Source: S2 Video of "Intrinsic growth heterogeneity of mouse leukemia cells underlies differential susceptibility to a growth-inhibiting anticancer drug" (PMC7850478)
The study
The authors keep L1210 mouse lymphocytic leukemia cells in a microfluidic device, the mammalian mother machine, for days in constantly flowing medium. They follow single-cell lineages by time-lapse microscopy, recording divisions and deaths, and test how they respond to the anticancer drug mitomycin C (MMC), which targets DNA replication.

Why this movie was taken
It shows the drug experiment at the higher of two doses, 200 nM MMC. Cells are first in drug-free RPMI-1640 medium with serum; in these experiments MMC medium replaces it at 96 h (5760 min) and stays on. The printed label names the medium. Nine growth channels, about 20 µm wide, stand side by side, with closed ends at the bottom and open ends at the top, facing the trench where medium flows. The view is greyscale, probably bright field; the cells also carry nuclear mVenus, but that signal is not evident here. Images were taken every 10 min with a 20× objective; the clock runs from 0 to 11630 min. Scale bar 50 µm.

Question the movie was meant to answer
What do individual cells do before and after the switch to MMC medium, and when does any change appear?

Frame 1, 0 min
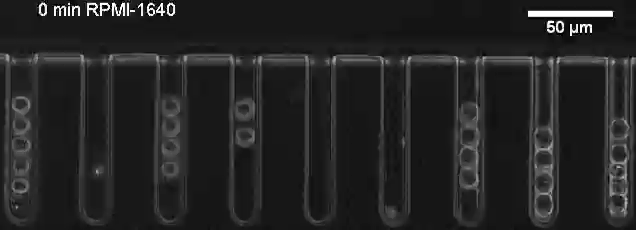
L1210 cells are mouse lymphocytic leukemia cells that grow in suspension without needing to attach, so they can proliferate as loose, rounded cells inside these narrow blind-ended channels. Nutrients and serum factors reach them by diffusion from the medium flowing past the open ends. As cells grow and divide, the column lengthens toward the trench, where flow should carry off the surplus; cells nearer the closed end can stay for many generations. In culture this line typically doubles in about half a day, so the 96 h drug-free period allows several cycles as each lineage's own baseline.

The experiment will then test DNA replication. Once reduced inside cells, mitomycin C alkylates guanines and crosslinks the two DNA strands, which blocks replication forks. Its effects may therefore depend on cell-cycle position and take hours to appear, as arrest, enlargement or death.

At the start, in RPMI-1640, the population is sparse and unevenly seeded: six channels hold about two to five cells each, mostly round, smooth-edged and roughly 10 µm across, as expected for intact lymphoid cells. The other three hold no clear intact cell, only small remnants or nothing, and a few small, granular bodies among the columns may be dying cells or debris. Growth cannot be judged from one frame.

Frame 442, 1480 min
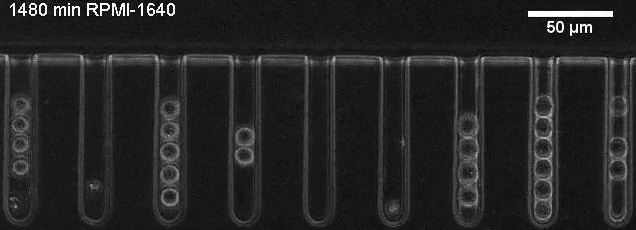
The drug-free lineages are dividing, and loss at the open end keeps each column short. The seventh channel shows the rhythm: its cells divide together at about 300 min and again at about 900–940 min, a cycle near 10 h. In the fourth, two cells become three by 240 min and four by 300 min, so both founders probably divided once. Only two remain by 570 min with no remnants left behind; one divides again near 1010 min, and the column is back to two by 1100 min. Flow probably carries off the surplus: a single intact cell sits alone at the mouth of the seventh channel at 890 min and of the eighth at 910 min, then is gone. After 1480 min, about two and a half cycles, all six occupied channels still hold only two to six cells. Columns do not settle past a level some 25 µm below the mouth, perhaps because flow reaches in that far. Steady numbers here therefore probably reflect turnover, not arrest.

The ninth channel's granular bodies are gone by 1480 min, leaving three smooth, round cells. The remnants in the second and sixth channels never grow, supporting dead cells or debris. I should qualify my earlier picture: some columns float clear of the closed end and shift, so the deepest cell is not firmly anchored.

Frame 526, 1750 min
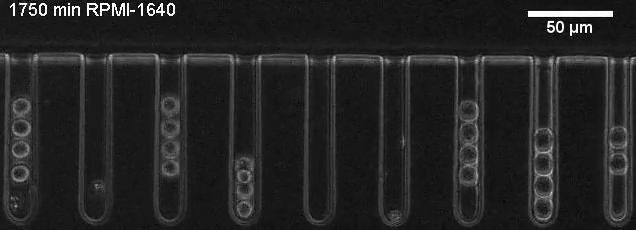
The drug-free lineages keep growing and dividing, and another cell is caught leaving. In the eighth channel, the outermost of six cells sits alone at the mouth at 1510 min and is gone by 1550 min, which supports the washout idea. That column ends with four, with no corpse left behind.

Divisions offset such losses. The third channel's five cells become six smaller ones by 1550–1600 min, so at least one divided; by 1680 min, four remain, and the closed end is empty, so a whole column can shift outward. The seventh divides in a burst: four large cells become five by 1500 min and about seven by 1530 min, roughly 10 h after its last round. The lengthened column reaches the washout level, and only four small cells remain by 1550 min.

In the fourth channel, both cells enlarge until 1600 min. The upper turns granular and irregular by 1650–1680 min, and four smaller bodies follow by 1750 min. The lower cell probably divided after reaching full size; the upper may have divided too, or died and fragmented, since granularity fits apoptosis. Any such death would be drug-free background, not MMC.

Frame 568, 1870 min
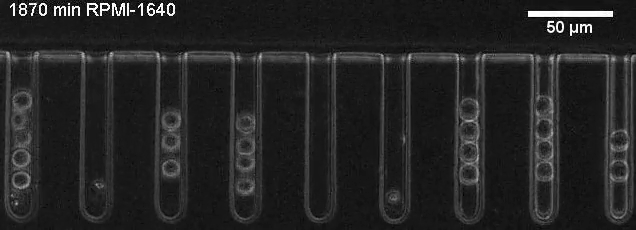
The drug-free lineages show a burst of division, then fast loss at the open end. In the eighth channel, four cells become five by 1770 min and about seven smaller ones by 1800 min, so most probably divided within an hour. Such near-synchrony would fit close relatives sharing recent division times. By 1810 min only four remain, with no corpses. The longer column had reached about 25 µm below the mouth, so flow probably took several cells within one 10 min interval, while the survivors later drift outward.

In the first channel, a middle cell probably divides by 1800 min, leaving two smaller neighbours and five cells overall. The third loses one of four between 1840 and 1850 min without a remnant, again suggesting washout.

The fourth channel's four bodies become larger, round, intact-looking cells and stay four, so both cells probably divided around 1600–1750 min; my suspicion of apoptosis there now looks wrong.

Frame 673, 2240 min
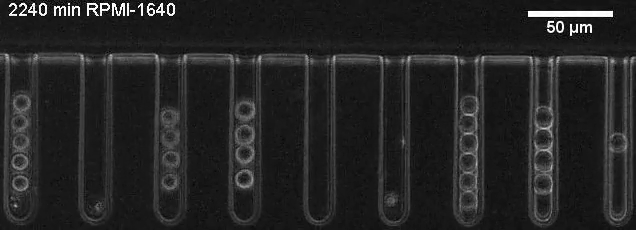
The drug-free lineages finish another growth phase and divide, again with close relatives dividing nearly together. In the seventh channel, four cells fill out until 2050 min and the outermost is gone by 2110 min. The three large survivors then become five bodies by 2180 min, the top one still irregular and perhaps in mitosis, and six small cells by 2240 min. All three therefore probably divided within about 130 min, and the longer column now reaches the closed end.

The third channel goes from three enlarged cells to four, then five, then loses at least one outward, leaving four smaller cells. Its previous division was around 1550–1600 min, so a cycle of roughly 8–10 h is plausible.

The fourth and eighth columns, born around 1750–1800 min, mostly enlarge without dividing, as expected for cells in interphase. The ninth probably divides too, but washout leaves one cell, so a healthy lineage could vanish by chance before any drug arrives.

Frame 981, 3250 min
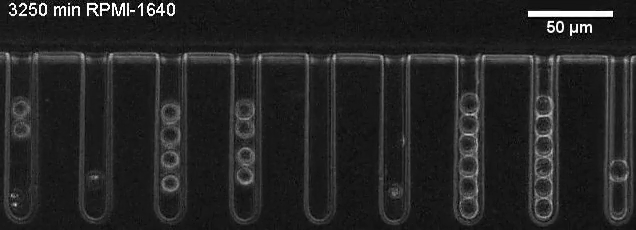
The drug-free lineages keep cycling, and crowding now pushes cells out of single file. In the fourth channel, the deepest cell divides by 2380 min and the outermost at about 2400 min, leaving one ordinary cell and one small, bright body. That body then lies across two smooth neighbours, whose outlines show through it, and widens only from about 8 to 10 µm by 2980 min. It could be a slow cell squeezed out of line or a dying one. A second small, bright body near the closed end at 2980 min favours the first reading, because it appears when the deepest cell divides and becomes an ordinary cell by 3150 min. Brightness and granularity alone are therefore poor evidence of death here. The first body moves to the column's outer end by 3050 min and is gone by 3180 min, probably washed out.

The third channel's four cells enlarge by 2570 min. About seven are present at 2750 min, three of them near the mouth, and four remain by 2910 min. That puts division roughly 9 h after the last, supporting the earlier cycle estimate. The first channel's four enlarged cells give way to two small ones by 3100 min, probably division followed by washout. The ninth lineage survives as one cell that does not divide in this whole interval of about 17 h, so cycle times already differ between lineages.

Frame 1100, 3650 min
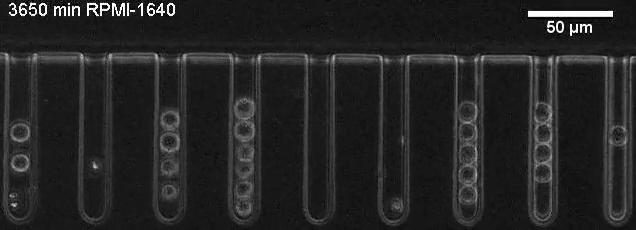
The drug-free lineages are still dividing, and siblings are not always tightly synchronised. In the seventh channel, four large cells remain at 3320 min. By 3400 min the outer part of the column holds four smaller cells while the inner two are still large, so the outer pair probably divided first. Two cells are then lost, and five smaller ones are present by 3510 min, when the inner cells have probably divided too. In the eighth, six cells enlarge until 3400 min, two are gone by 3450 min, and smaller cells appear by 3580 min.

In the fourth channel, the two inner cells become four by 3650 min while their outer neighbours stay large and undivided. The deepest cell of the third also divides by 3580 min; a faint outermost cell there, dying or out of focus, is gone by 3650 min. The ninth lineage divides by 3400 min but again keeps only one cell. The first channel's pair only enlarges, as in interphase.

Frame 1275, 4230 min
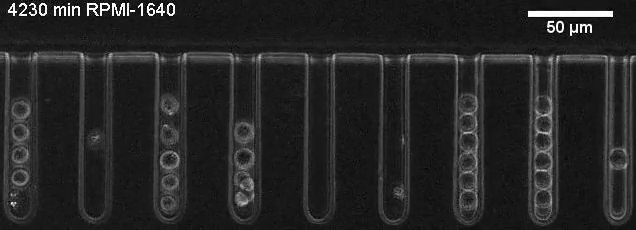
The drug-free lineages complete another cycle, with mixed timing. Both enlarged cells of the first channel divide by 3700 min, and their four daughters then only grow. In the fourth, the two large outer cells probably divide at about the same time, making eight. Only four remain by 3780 min, all intact, so overcrowding again probably cost the column its outer cells.

The seventh column loses a cell, then its four large cells become six smaller ones between 4050 and 4150 min. The eighth goes from four to six by about 4170 min. Both divide about 10–11 h after their last round, slightly later than the earlier estimate. The third shows that this is not universal: two already large cells stay undivided past 4150 min, when the outer one probably divides, and the two small inner cells have grown little since 3580 min.

At 4230 min the inner fourth-channel cells give way to bright, irregular bodies. Division or death could explain this, though a similar cluster there earlier proved to be division.

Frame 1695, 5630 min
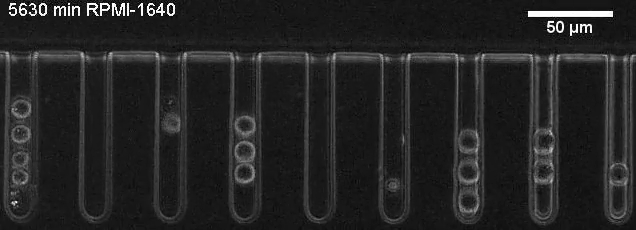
The lineages reach the end of the drug-free period still mostly intact, but their cycle has slowed. In the fourth channel, the irregular inner bodies resolve into round, intact cells by 4710 min, so they were dividing, not dying. Its cells divide again at about 4920, 5000 and 5170 min, making six, and washout leaves three by 5450 min. The seventh divides at about 4740–4800 min, drops from six to three by 5150 min, and the survivors grow very large. The eighth divides at about 4740 and 4850 min and keeps two. None of these survivors has divided again by 5630 min, about 13–15 h after the seventh's and eighth's births, although both columns cycled in 10–12 h before. In the first channel all three cells divide near 4400–4440 min, but the innermost not again until about 5410 min, 16 h later. The ninth's single cell divides near 4480 and 5270 min, losing a daughter each time. Crowding has eased, so it cannot explain this slowing; medium or device conditions might, but nothing here reports them.

The slow third lineage is failing without drug. Five cells persist with little growth to 4710 min and two remain by 4880 min. The outer one is a granular remnant by 5010 min, probably dead; its neighbour stays hazy and undivided.

Only 14 or so cells remain as the switch approaches. Several are large and probably late in their cycle.

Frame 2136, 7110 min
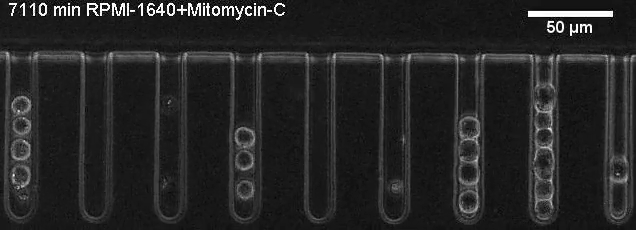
Mitomycin C replaces the drug-free medium, and the cells are not killed at once: they divide, then their fates split. The seventh channel's deepest cell had already divided by 5680 min, before the switch; its neighbour follows by 5850 min and the outermost near 6080 min. The eighth's pair divides at about 5780 and 5890 min, the fourth's at about 5980 and 6130 min. These large cells had probably finished replication before many crosslinks formed. Their cycles had lasted about 16–20 h, so slowing began before the drug.

The seventh's four survivors, born at about 5680 and 5850 min, are still large and undivided at 7110 min, 21–24 h later and beyond even that slow cycle. Yet two of the eighth's four divide near 6640 and 6760 min, and one of the fourth's two near 6950 min, only about 14 h after birth, while their sisters do not. Stalled forks holding some cells in S or G2 through checkpoint signalling would fit, though neither is visible here, and crosslink load could differ between sisters.

In the first channel, one large cell turns crescent-shaped and splits into two unequal bodies at 6930–6970 min, then is a single round cell again by 7000 min, probably a division that failed.

The third channel's hazy cell disintegrates near 6140 min, but it was failing before the drug. The ninth's lone cell stays single for about 31 h, against 13–20 h in its drug-free cycles.

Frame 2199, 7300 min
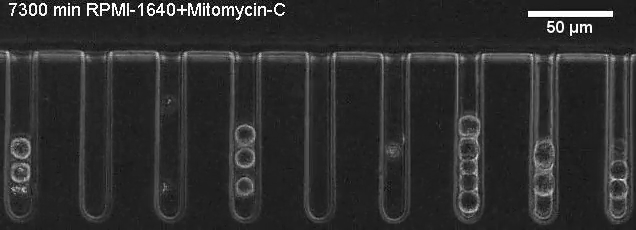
About 25 h into mitomycin C, some delayed cells reach division, but several probably fail to complete it. In the seventh channel, one inner cell gives way to two smaller ones by 7170 min, about 25 h after its own birth, while its three neighbours stay large and undivided. It probably repaired or bypassed enough crosslinks to enter mitosis.

The ninth's lone cell turns irregular at 7140 min and yields three bodies. Two settle into smooth, round cells by 7290 min; the third is a pale, low-contrast outline beside them, perhaps a third product of an abnormal division or shed cytoplasm.

Two divisions seem to reverse. In the eighth channel, the two deepest cells, born near 6640 min, lose the border between them by about 7180 min and become one larger cell. The column outside still blocks the exit and no corpse is left, so re-fusion after incomplete cytokinesis is likelier than loss. In the first channel, the innermost cell breaks into irregular bodies at 7210 min; two small ones at 7250 min are replaced by one full-sized cell by 7270 min. In human cells, DNA bridges left after replication stress delay the final cut between daughters (PMC12217976), so crosslink damage could act this way, but no DNA is visible here.

The outer cells of the first and eighth channels vanish by 7220 and 7290 min without corpses, so washout is likelier than drug killing. The fourth's three cells stay intact.

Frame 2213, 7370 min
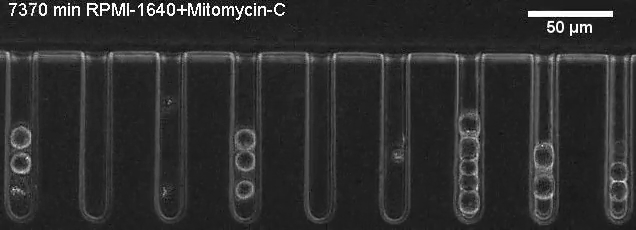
Little changes in 70 min: no cell clearly divides, and most stay intact about 27 h into mitomycin C. A gap this short cannot show arrest by itself, but the three larger cells in the seventh channel are now about 25–28 h old and still undivided, past even the slow 16–20 h cycle just before the drug. They are therefore probably still held by replication damage with their membranes intact, rather than dying yet. The two smaller cells beside them also persist, supporting the recent division there.

In the first channel, the two remaining cells stay round, full-sized and intact, so the inner one has survived its probable failed division. The granular material between it and the closed end is not a new corpse: bright granules have lain at that closed end since the start, long before the drug, so they say nothing about drug killing. In the ninth, the two round cells persist and the pale outline floats beyond them. The fourth channel's three cells also survive undivided.

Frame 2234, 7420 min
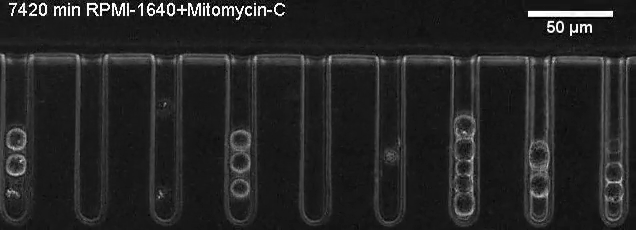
No cell divides or breaks up in these 50 min, about 28 h after the switch to mitomycin C. The drug's effect still shows as waiting rather than rapid killing. The outer large cell of the eighth channel is about 17 µm long, against roughly 10 µm for cells at the start, and stretches along the channel without a visible cleavage furrow. It has probably kept making protein and membrane while damaged DNA holds it short of mitosis, although this interval alone shows no clear growth.

In the ninth channel, a pale outline persists beyond two round cells. All three came from the single cell that broke up near 7140 min, so it is probably a failed third product of that division or cytoplasm shed during it, rather than an older corpse.

The seventh's five cells stay intact, though the outermost now contains bright granules, which may be early damage but are not yet evidence of death. The first channel's two cells and the old granules beside them are unchanged.

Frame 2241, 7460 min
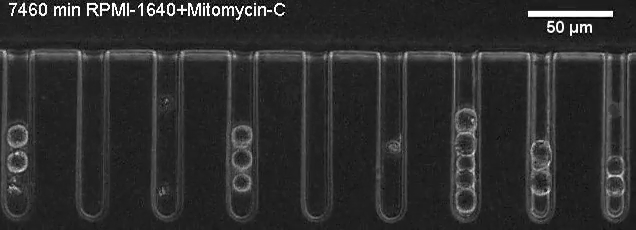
No cell divides or newly breaks up in these 40 min, about 28 h into mitomycin C, so the damaged cells still keep their integrity while their cycle is delayed. The eighth channel's outer cell remains about 17 µm long with no cleavage furrow, consistent with a cell held short of mitosis, though this interval is too short to show arrest by itself.

In the seventh channel, all five cells persist. The outermost now shows mainly one bright granule near its side rather than several along its inner edge, and its outline stays smooth. That argues against apoptosis under way; the granules were probably mobile vesicles or surface debris, so they are weak evidence of damage.

The ninth's pale body has drifted nearly 20 µm toward the mouth as a small, dim, irregular remnant, while its two round neighbours stay put. It never regains a bright rim, so this product of the abnormal division near 7140 min was probably not viable, in contrast to its two smooth sisters.

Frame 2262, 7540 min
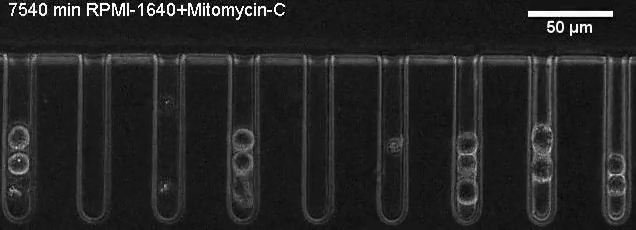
The abrupt change in this interval, about 29 h into mitomycin C, is in the fourth channel, where the innermost cell loses its intact form. It is round at 7500 min, uneven inside by 7510 min, and a dim, ragged, elongated body by 7540 min, while both neighbours stay smooth. Because it was the smallest of the three and had not swollen toward mitosis, death is likelier than division. Irregular bodies have misled me before, so later frames must decide, and one cell cannot show that the drug was responsible.

The seventh channel's loss is probably mechanical. Its five intact cells spread to a longer column by 7510 min, bringing the outermost within roughly 25 µm of the mouth; both large outer cells are gone by 7540 min without corpses. Washout thus removes two probably arrested cells whose fate stays unknown.

The eighth's enlarged outer cell remains whole and unfurrowed. The ninth's remnant has been cleared, probably by flow.

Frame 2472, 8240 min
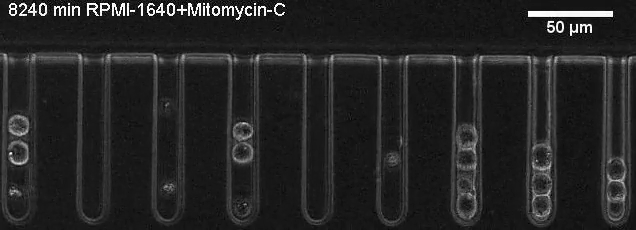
Mitomycin C slows these cells rather than stopping them uniformly: two more probably divide, while similar neighbours stay undivided. In the seventh channel, the large deepest cell rounds up and gives way to two bodies by 7580 min. It was born near 5680 min, so it needed roughly 32 h, twice its previous cycle, to reach mitosis. One product is dim and uneven from the start, with bright granules at its edge, perhaps because it inherited damaged DNA. In the eighth, the inner cell, itself probably formed when two sisters re-fused, becomes two at about 7770 min, but its enlarged outer neighbour never does. Probably each cell carries a different crosslink load or repairs it at a different rate.

The fourth channel's innermost cell dies slowly. It bulges and twists from 7540 to 7670 min, draws in to a small, round, bright body from 7680 to 7730 min, then suddenly loses contrast and is a ghost of granules by 7770 min. Blebbing, shrinkage and then a leaky membrane fit apoptosis followed by secondary necrosis, though no marker reports it.

The fourth's other two cells and the first channel's pair stay round and undivided. The ninth's two cells are about 18 h old and undivided, which does not yet exceed that lineage's 13–20 h drug-free cycles.

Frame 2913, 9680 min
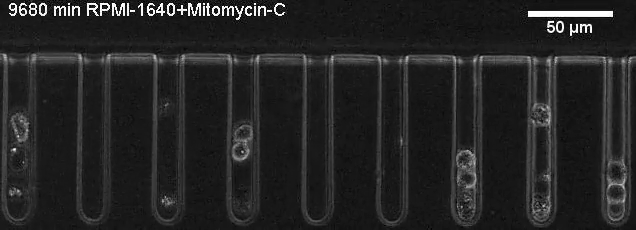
About 41–65 h into mitomycin C, delayed cycling gives way to death across several columns. In a drug-free movie from the same study, columns still divide roughly every 9–10 h near 9900 min, so time in the device alone need not cause this. In the seventh channel, the deeper daughter turns irregular at about 8300 min and both late daughters are granular by 8370–8470 min, perhaps because they carried unrepaired crosslinks through mitosis. Of their two outer neighbours, the inner blebs and sheds fragments at 9000–9150 min; both are smaller and grainier by 9680 min. The first channel's inner cell is intact at 8980 min and a dim ghost at 9000 min, so its membrane probably failed suddenly; the outer turns ragged by 9620 min. The eighth's outer cell stretches at 8310 min and leaves a column of granular material. The fourth's outer cell turns ragged from about 8450 min and emerges smaller by 8780 min.

This pattern fits late, cell-by-cell apoptosis or failed mitosis, though neither pathway is visible.

Sisters also seem to re-fuse. The ninth's two cells lose their border near 8510 min and are one larger cell by 8530 min, far from the mouth and with no corpse; it divides again at about 9110 min. The eighth's inner pair likewise becomes one by 8700 min. Such cells would be binucleate or polyploid, but their nuclei are not seen.

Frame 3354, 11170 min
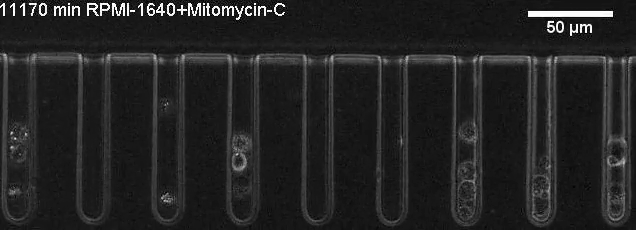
Death now overtakes the long-delayed cells, and no clear division occurs in about 25 h, longer than even the slow cycle just before the drug. The seventh channel's two outer cells, probably the longest survivors there, keep firm outlines until about 10380 min. By 10420 min the outer is a scatter of granules and its neighbour is dimming; both then persist as faint, grainy bodies. Failure is thus quick once it begins, after about 77 h of mitomycin C and some 54 h after these two were born. The lost contrast suggests leaky membranes and escaped contents, as in late apoptosis or secondary necrosis, and no phagocytes are here to clear the corpses.

The first channel's outer cell shrinks near 9770 min and is a speckled clump by 9950 min, confirming its death. The eighth's coarse outer body is gone by about 9720 min, probably washed out, leaving only dim, granular bodies. In the ninth, the deeper cell turns grainy at about 10650 min, while an outer one keeps its outline. The fourth's outer cell fades; its inner neighbour keeps a sharp rim but looks smaller, so its viability is doubtful.

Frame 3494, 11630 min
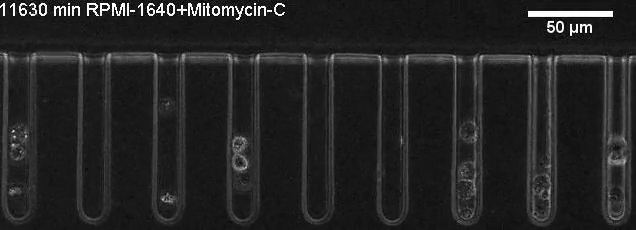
The population has stopped renewing itself after about 98 h of mitomycin C. No cell clearly divides in these 460 min; the last probable division was in the ninth channel near 9110 min, about 42 h ago, roughly twice even the slow cycle just before the drug. Most of what remains is corpses: the grainy bodies in the first, seventh and eighth channels keep nearly the same shape and place. Without divisions, nothing pushes these columns toward the flow, which probably helps the dead cells stay.

Two cells remain uncertain. The fourth's inner cell keeps its rim, but a rim alone does not prove life, and its outer neighbour remains granular. The ninth's outer cell keeps a continuous outline while its interior alternates between clear and grainy, which could be moving contents or focus. Its deeper neighbour stays dim and grainy.

Overall, the drug's damage appears late: early divisions continue, many cells then wait a day or more, several divisions fail or reverse, and widespread death follows only after about two days. Individual timing differs, and washout hides some fates.

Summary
L1210 cells grow in suspension, so they proliferate as round cells in blind-ended channels fed by diffusion. In drug-free medium, most lineages first enlarge and divide about every 9–11 h, often with neighbours dividing within an hour or two. Flow probably removes the outer cells, so columns stay short despite division. The pace is not constant: from about 4400–4850 min the survivors take roughly 16–20 h to divide, so slowing begins before the drug, and the ninth lineage takes 13–20 h from 2200 min onward. The third channel's lineage fails by 4880–5010 min without drug.

Mitomycin C arrives at 5760 min. Large cells still divide until about 6130 min, probably because they had largely finished replication. Fates then split. Three cells divide about 14 h after birth, while others stay large and undivided for 25–32 h. Crosslinks stalling replication forks would explain this, but the movie shows neither. Several late divisions fail: cells break up and re-form, or neighbouring sisters become one. Deaths cluster from about 8300 min, and the columns hold mostly granular corpses by 11630 min.

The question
The movie answers partly. Before the switch, cells cycle repeatedly but slow down. Afterwards they first divide, then many wait and enlarge, some divide abnormally, and most die one by one. A delay beyond the slow pre-drug cycle is clear by about 7110 min, 22 h after the switch; failed divisions appear from 6930 min; clustered death begins at about 8300 min, 42 h after it. The 3250 and 7110 min frames contrast cycling with delay, 7540 min shows a cell breaking up in the fourth channel, and 11630 min shows the collapse. Cause is less certain: about 14 cells met the drug, no drug-free channels run alongside, and washout hides some fates. A separate drug-free movie from the same study still shows division every 9–10 h near 9900 min, which supports the drug as the cause of death but leaves the pre-drug slowing here unexplained.

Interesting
1. Cells keep growing while division waits: an eighth-channel cell is about 17–18 µm long by 7110 min. Growth may continue during an S or G2 hold. I am fairly sure of the enlargement, not of the phase, and some enlargement preceded the drug. A FUCCI reporter with DNA-content measurement would test it.

2. Late division may not be rescue, and may not even finish. Two neighbours become one at about 7180 and 8700 min in the eighth channel, 7270 min in the first and 8530 min in the ninth, with no corpse and little chance of washout. The seventh channel's daughters, born by 7580 min, are granular by 8370–8470 min. Unresolved crosslinks could leave DNA bridges that block the final cut. My confidence in re-fusion is moderate, since nuclei are not seen. Histone-labelled chromosomes with a membrane marker would test it.

3. Cycle state may be shared within families. Neighbours often divide together, and the third channel's slow cells fail together before any drug. Yet several sisters behave differently in the drug. This could be inherited physiology, the local channel environment or uneven damage. Synchrony is fairly clear; inheritance is uncertain because relatives are also neighbours. Comparing tracked sisters with unrelated cells sharing a channel would separate these, and would show whether pre-drug cycle length predicts survival time in the drug.

